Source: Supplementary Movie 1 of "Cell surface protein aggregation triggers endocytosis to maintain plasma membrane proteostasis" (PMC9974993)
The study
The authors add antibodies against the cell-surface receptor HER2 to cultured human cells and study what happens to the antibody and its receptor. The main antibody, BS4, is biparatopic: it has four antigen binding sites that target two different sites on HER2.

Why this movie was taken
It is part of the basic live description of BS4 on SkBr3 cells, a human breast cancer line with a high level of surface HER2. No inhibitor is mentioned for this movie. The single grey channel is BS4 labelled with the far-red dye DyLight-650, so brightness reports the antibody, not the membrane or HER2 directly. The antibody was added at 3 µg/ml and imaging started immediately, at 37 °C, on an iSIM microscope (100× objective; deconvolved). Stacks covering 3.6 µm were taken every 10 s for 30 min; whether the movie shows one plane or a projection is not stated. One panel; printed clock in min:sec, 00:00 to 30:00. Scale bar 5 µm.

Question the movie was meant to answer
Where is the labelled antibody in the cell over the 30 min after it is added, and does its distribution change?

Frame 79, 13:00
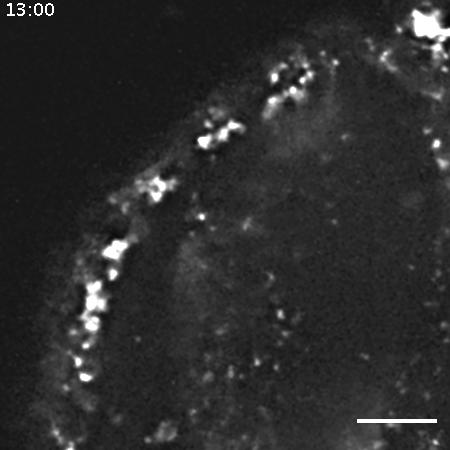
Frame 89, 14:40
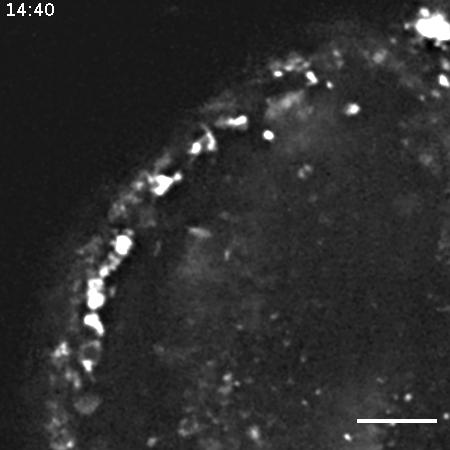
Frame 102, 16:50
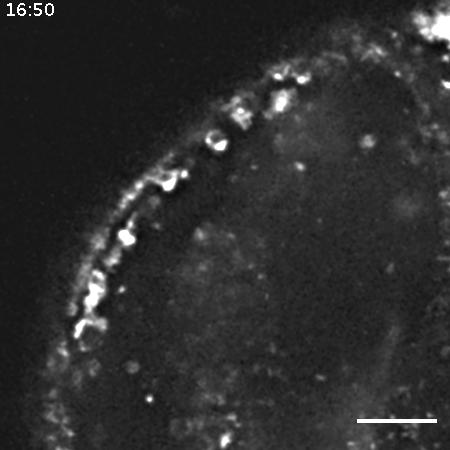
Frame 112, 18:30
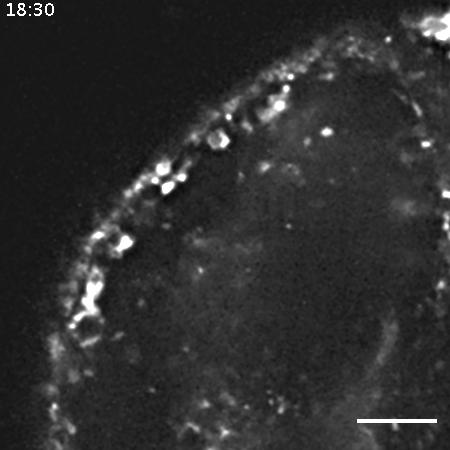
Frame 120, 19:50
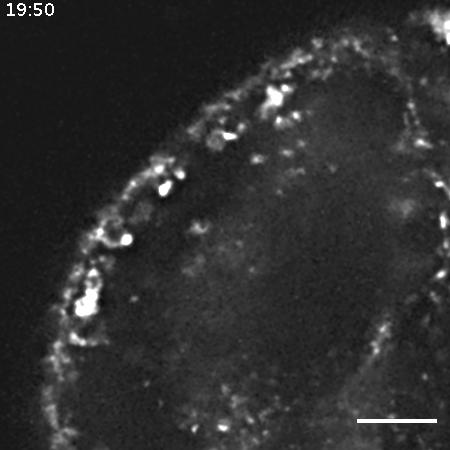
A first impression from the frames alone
A dim, cap-free round body seems to sit beside the bright assemblies for about 8 min, then touches the capped ring and may exchange label with it. Seen: a faint disc about 1 µm across is recognisable at almost the same place in the close-ups from about 13:00 through 14:40, 16:10, 18:50 and 20:30. It stays dim although very bright clusters lie 1–2 µm away. At 21:00–21:20 it sharpens into a dim loop touching the capped ring. The cap's label is spread around a crisp ring at 22:10, and two adjoining loops are visible at 24:00. The notes described one loop widening and being replaced. Inference: there may instead be two neighbouring compartments of different composition that meet, tether or fuse. A compartment poor in clustered HER2 beside a rich one would mean the clusters are sorted or held and do not spread freely. Alternative: a fold of upper or lower membrane coming into focus.

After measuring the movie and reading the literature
A dim vesicle beside a capped one, unfused
In one cell, a faintly labelled, micrometre-sized bubble stays for many minutes beside a similar bubble carrying a bright antibody cluster; they touch without visibly merging, although a small exchange of label cannot be excluded.

Limits first. This is one pair of bodies in one cell, and none of the three other movies opened can resolve such a pair. There is no z-stack, membrane or fluid marker, and the bright cap is saturated in 27 of 27 frames measured, so the proposed test of label transfer cannot be done properly.

What is seen. A dim round body about 1.1 µm across lies in the gap between two bright antibody assemblies from 12:30 to about 24:00. It is brighter than nearby cytoplasm in 70 of 70 frames; about 1% of 1,000 control sites reach the same contrast. Its outline is irregular for a minute or two around 15:10-16:40, then clear. It changes from a filled disc to a loop at about 20:20-21:10. A bright string growing from the neighbouring assembly at about 17:00 bends along its edge, rounds up and leaves. The first reader's description holds.

What it probably is. A vesicle. The authors agree: the 20:00 still in Supplementary Fig. 3a boxes this pair and points at both as vesicles containing BS4. The bare wall of the capped ring is about as dim as the disc's wall, so the two need not differ in kind; one simply carries a bright cluster. That is inference.

Do they fuse? Full fusion is unlikely. Both outlines persist to about 24:00, and a peak lies between the two centres in 20 of 21 frames from 20:50 to 24:10, though that peak may partly be a cluster at the contact. The spreading of the cap at 22:10 is a single frame; the cap is back ten seconds later.

What speaks against a clean separation. The disc's contrast climbs from about 32 before contact to 44-55 afterwards. At first contact the ring's sum dips about 12% while the disc's rises about 15%; the ring then largely recovers. The brightening starts before contact, as the disc becomes hollow, so focus or light from the touching wall may explain it. After 24:00 the disc shrinks while the ring is slightly wider. A small or late exchange therefore remains possible.

Context. Surface HER2 caps made by another biparatopic antibody and fusion of neighbouring macropinosomes are published.

Verdict. Observation confirmed; two side-by-side compartments supported and already pictured; full fusion not supported; limited exchange undecided. Only this pair's time course is new, and interest is low.

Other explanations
1) Full fusion at 21:00-22:10: about 4%. For: touching loops at 126-131. Against: two outlines to about 24:00, 20 of 21 frames with a peak between centres. 
2) Limited or transient exchange of label or fluid without full fusion: about 12%. For: disc contrast gain across contact, ring sum dip at 126-131, later disc shrinkage and ring widening. Against: disc brightening starts at 108-122, before contact; ring sum largely recovers; saturation. 
3) Fold of upper or lower plasma membrane coming into focus: about 9%. For: filled look for 7 min. Against: round, becomes hollow, string bends round it. 
4) Unrelated patches sharing the site: about 5% overall, mainly before frame 106, when the outline is irregular. Against: 70 of 70 frames positive. 
5) Deconvolution artefact beside saturated clusters: about 2%. Dark halos do occur, but the disc is positive and round. 
An older or otherwise different compartment is compatible with two unfused vesicles and cannot be tested without markers; the similar dim bare walls make it unnecessary.

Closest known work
PMC9974993 (source; passages and figures above read): the nearest; it shows the same pair as a still. Left as new: only the time course of this 1 pair. 
PMC10011572 (opened, passages): biparatopic zanidatamab forms polarized HER2 caps on the SK-BR-3 surface at 5-15 min. Same: cross-linked HER2 gathers into a cap. Differs: whole-cell surface caps, not vesicle caps. 
PMC8980073 (opened, passages): macropinosomes associate, tether and fuse in Dictyostelium, with similar association in HT1080. Same: adjoining macropinosomes. Differs: fusion is shown there, not here. 
PMC8325962 (abstract only): tubulating subdomains on macropinosomes, a lead for the string at 102-105. 
PMC9359993 (abstract only): kiss-and-run cargo flow between endosomes, not demonstrated here.

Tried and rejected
Automatic tracker drawn to puncta. Conserved-total fusion test: not valid, cap saturated in 27 of 27 frames. Ring diameter and disc area: suggestive only; ring detection is poor at 123, 139 and 157-158 and the disc mask excludes the ring's surroundings. Repeat in other movies: 0 of 3 opened can resolve a pair. Six literature searches and two papers opened beyond the source gave no report of the same pair behaviour; this is a limited search. My earlier wording that the disc showed no lasting gain was too strong: contrast does rise across contact.

